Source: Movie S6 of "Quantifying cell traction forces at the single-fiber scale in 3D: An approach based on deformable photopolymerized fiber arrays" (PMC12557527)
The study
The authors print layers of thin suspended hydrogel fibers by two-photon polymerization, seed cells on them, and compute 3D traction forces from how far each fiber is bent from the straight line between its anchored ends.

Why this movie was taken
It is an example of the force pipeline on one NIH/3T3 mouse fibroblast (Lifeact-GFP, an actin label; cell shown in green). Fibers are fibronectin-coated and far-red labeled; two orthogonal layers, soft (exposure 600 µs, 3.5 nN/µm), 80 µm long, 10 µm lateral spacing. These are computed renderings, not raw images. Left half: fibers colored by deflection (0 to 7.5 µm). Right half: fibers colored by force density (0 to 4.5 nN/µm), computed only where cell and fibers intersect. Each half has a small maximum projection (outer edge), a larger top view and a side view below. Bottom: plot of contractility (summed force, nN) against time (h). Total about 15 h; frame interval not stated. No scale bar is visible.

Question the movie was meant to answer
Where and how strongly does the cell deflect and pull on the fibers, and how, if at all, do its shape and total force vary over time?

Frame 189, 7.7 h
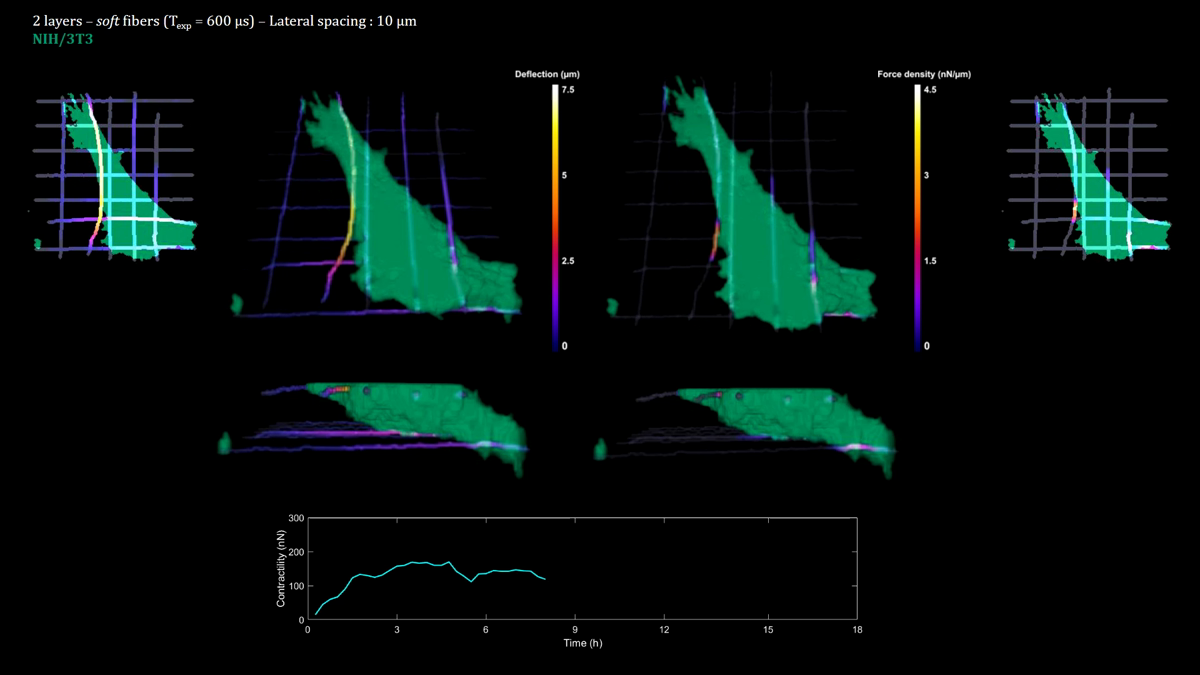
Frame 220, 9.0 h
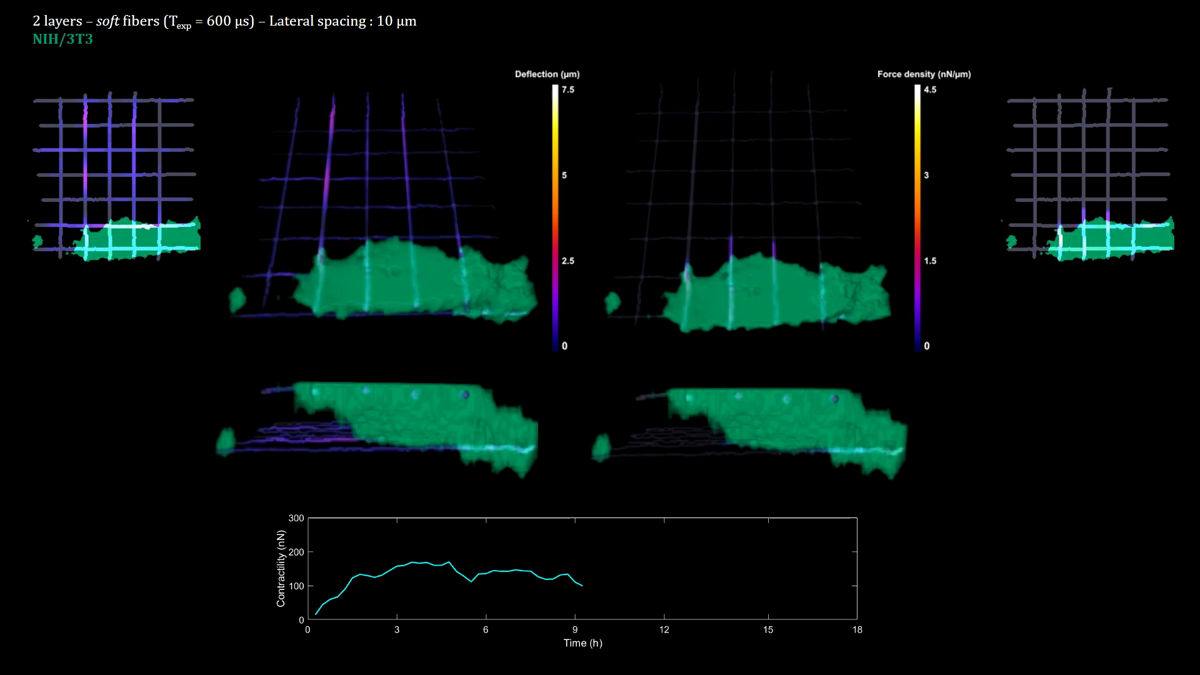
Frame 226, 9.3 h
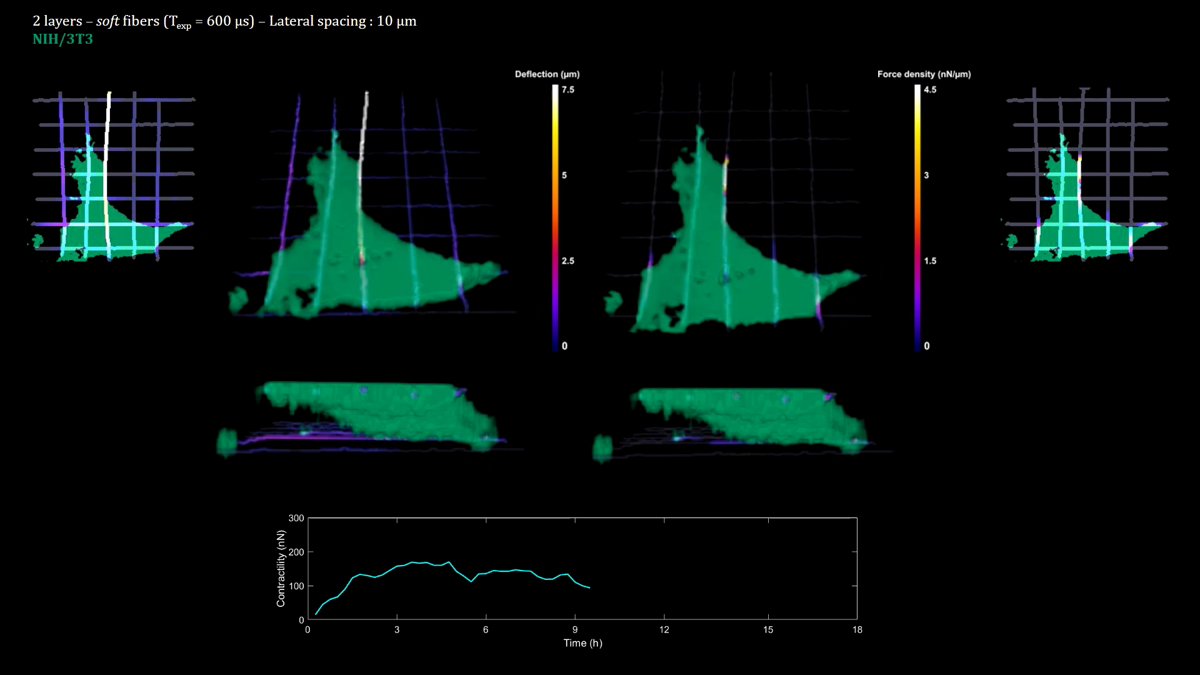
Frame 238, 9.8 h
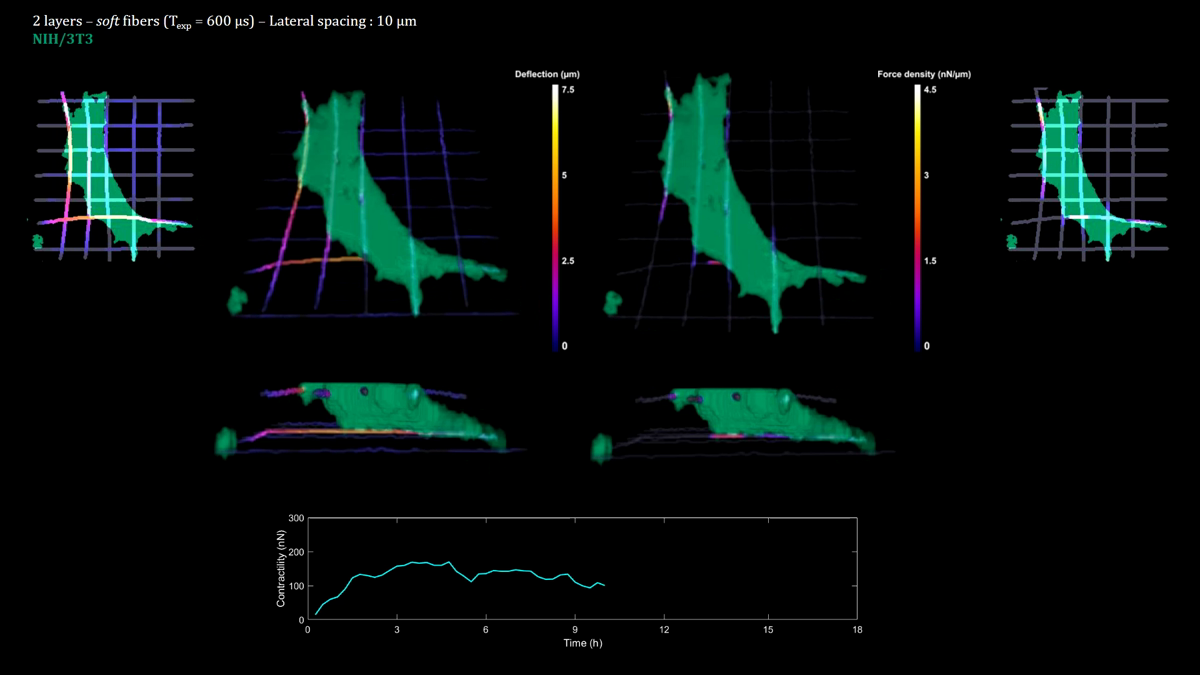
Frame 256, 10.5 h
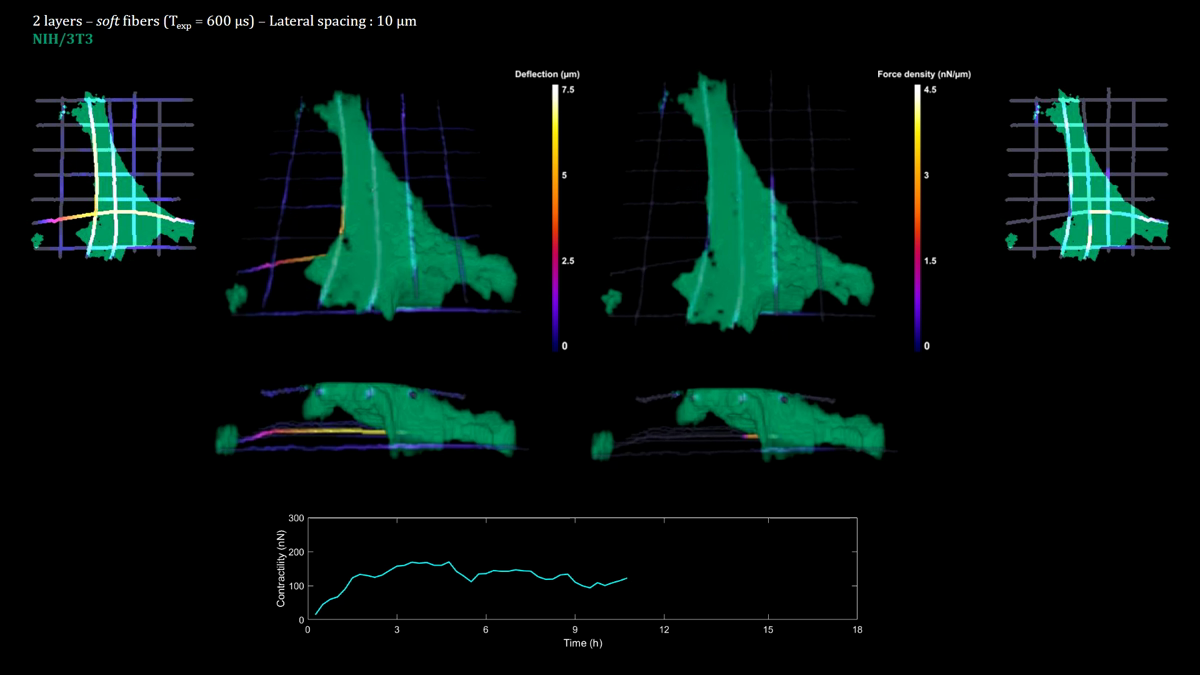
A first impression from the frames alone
The cell repeatedly regrows along paths it has just lost, very fast. Seen: the opposing arm withdraws by 5.0 h and is back by 5.3-5.5 h. The long tail collapses at 9.0 h and an arm covers about 35 µm of the same route by 9.3 h. After the 11.2 h collapse the cell again extends along upper fibers, but on the flank it had moved to. Tail collapse normally releases a cell to move away from the tail; here the abandoned side often becomes the next front. Inference: the track may keep a memory, such as membrane tethers, residual adhesion material or remodelled fibronectin. Alternatively, few fibers are available and polarity resets at random.

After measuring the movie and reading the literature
Fibroblast quickly re-extends along fibers it just left
In two of three events a fibroblast lost a long arm and grew one back over the same ground within 15 minutes, but the same preference for old ground appears when the movies are run backward, so no memory of the path is shown.

The decisive tests for a path memory, conditioned against fresh fibers and fast membrane imaging, cannot be run on these movies. The available tests do not support memory, though two measurements lean its way.

A fibroblast on a grid of thin suspended fibers holds itself by long arms. Movie S1 is raw fluorescence of the same cell, imaged every 15 min. Two of the three events are seen. At 9.0 h the upper arm is gone; one image later an arm reaches 42.8 µm from the old outline (36 µm at nominal fiber pitch), 99% on ground covered before. At 5.0 h the right arm is lost and at 5.25 h it is back by 29.9 µm. The third event is not retracing: at 12.0 h only about half of the advancing tip is on old ground and at 12.25 h none. Fiber register and a persistent shed fragment argue against a spliced frame.

Does history guide the arm? In five cells, 52 of 64 large steps favor old ground over what was available. Run backward, 49 of 61 do. A cell that moves within a small range gives this with no memory. Ground entered by new tips had been used 2-5 h earlier less often than it was used 2-5 h later (55% vs 71%), although growing cells raise the later figure. Reversal would miss a permanent effect that confines the cell.

Does history speed the arm? In this cell yes: old-ground steps are longer (10.9 vs 8.4 µm, p = 0.009), and I could not remove this by excluding collapses (p = 0.011) or early times (p = 0.005). S7 agrees only without large losses (p = 0.003); its full set gives p = 0.07. S8 and both HUVEC show no difference. The tests are uncorrected and the steps dependent. All four other cells make steps of 24-55 µm onto mostly new ground.

The vacated path at 9.0 h carries no measurable excess of actin, while the small fragment is plainly detected. On-fiber signal at 11.25 h is somewhat higher and unexplained. Membrane or protein would be invisible. The lower-bound speed, 2.4-2.9 µm/min, is below the 6.58 µm/min of ruffles on suspended fibers.

The paper passages and Figs 1, 3 and 4 do not describe this. The nearest opened result is footprint-guided return in epithelial cells on printed lines. What is left is one fibroblast retracing twice; the cause is untested, and ordinary spreading in a small home range is enough.

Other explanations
(a) Residue or footprint memory: about 13%. For: S1 and the S7 subset above; footprints known in other cells (PMC8257581); fibroblast tracks (PMC10431708); this cell leaves a fragment. Against: the reversed-movie result, and S8, S9, S2 without a difference. Reversal would miss a permanent effect that merely confines the cell, and unlabeled protein is invisible.
(b) Recoil-triggered spreading, wherever history lies: about 6%. Steps after a loss of at least 25% look longer than others in S1 (old ground 14.5 vs 10.2 µm), S2 (16.2 vs 9.1) and S9 (17.9 vs 10.8), but shorter in S7 (9.7 vs 13.7); S8 has too few others. The 15 min step hides the order of events.
(c) Surviving actin-rich tether: about 3%. Off-fiber signal in the abandoned area at 9.0 h 0.74 vs 0.65 in never-visited ground; on-fiber 3.33 vs 3.40; the fragment reads 14.8. At 11.25 h on-fiber signal is 4.60 vs 3.77 and was not resolved further. A tether without actin is not excluded; a faint haze near fiber 2 at 9.0 h is unresolved.
(d) Spliced or misregistered frame: about 1%.

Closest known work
Nearest opened: PMC8257581. MDCK, Caco2 and, more mildly, RPE1 cells leave long-lived footprints (fibronectin and laminin stained on MDCK-conditioned lines) and MDCK turn back into visited ground. Same: return to visited ground. Differs: whole cells on flat printed lines, with a conditioned-substrate control. Left as new: only that one suspended-fiber fibroblast re-extends an arm over lost ground in 15 min, without evidence of memory.
PMC10431708 (abstract opening only): fibroblasts deposit membrane tracks, a spatial memory that guides cancer cells.
PMC7374753 (opened): protrusions of fibroblastic cells including NIH-3T3 on suspended fibers, ruffles at 6.58 µm/min; no regrowth on lost paths in the passages read.
PMC4361054 (opened): fibroblasts on fibers change to strong contraction and expansion along the fiber; no path history in the passages read.

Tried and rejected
My earlier explanation of the S1 difference (new-ground steps early, old-ground steps after collapses) was tested and rejected: it survives both checks. Spliced frame. Residual actin on the vacated path. Pooled old vs new steps including S1: 164 vs 76, median 12.4 vs 10.7 µm, p = 0.046, against my reading but weak because steps repeat within cells. Old-ground share against availability, previously set aside: 52 of 64, shown to be matched in reverse. The missing decisive tests, conditioned versus fresh fibers and minute-scale membrane imaging, cannot be run here. S7 and S8 masks fragment at times; S9 is rendered as well.

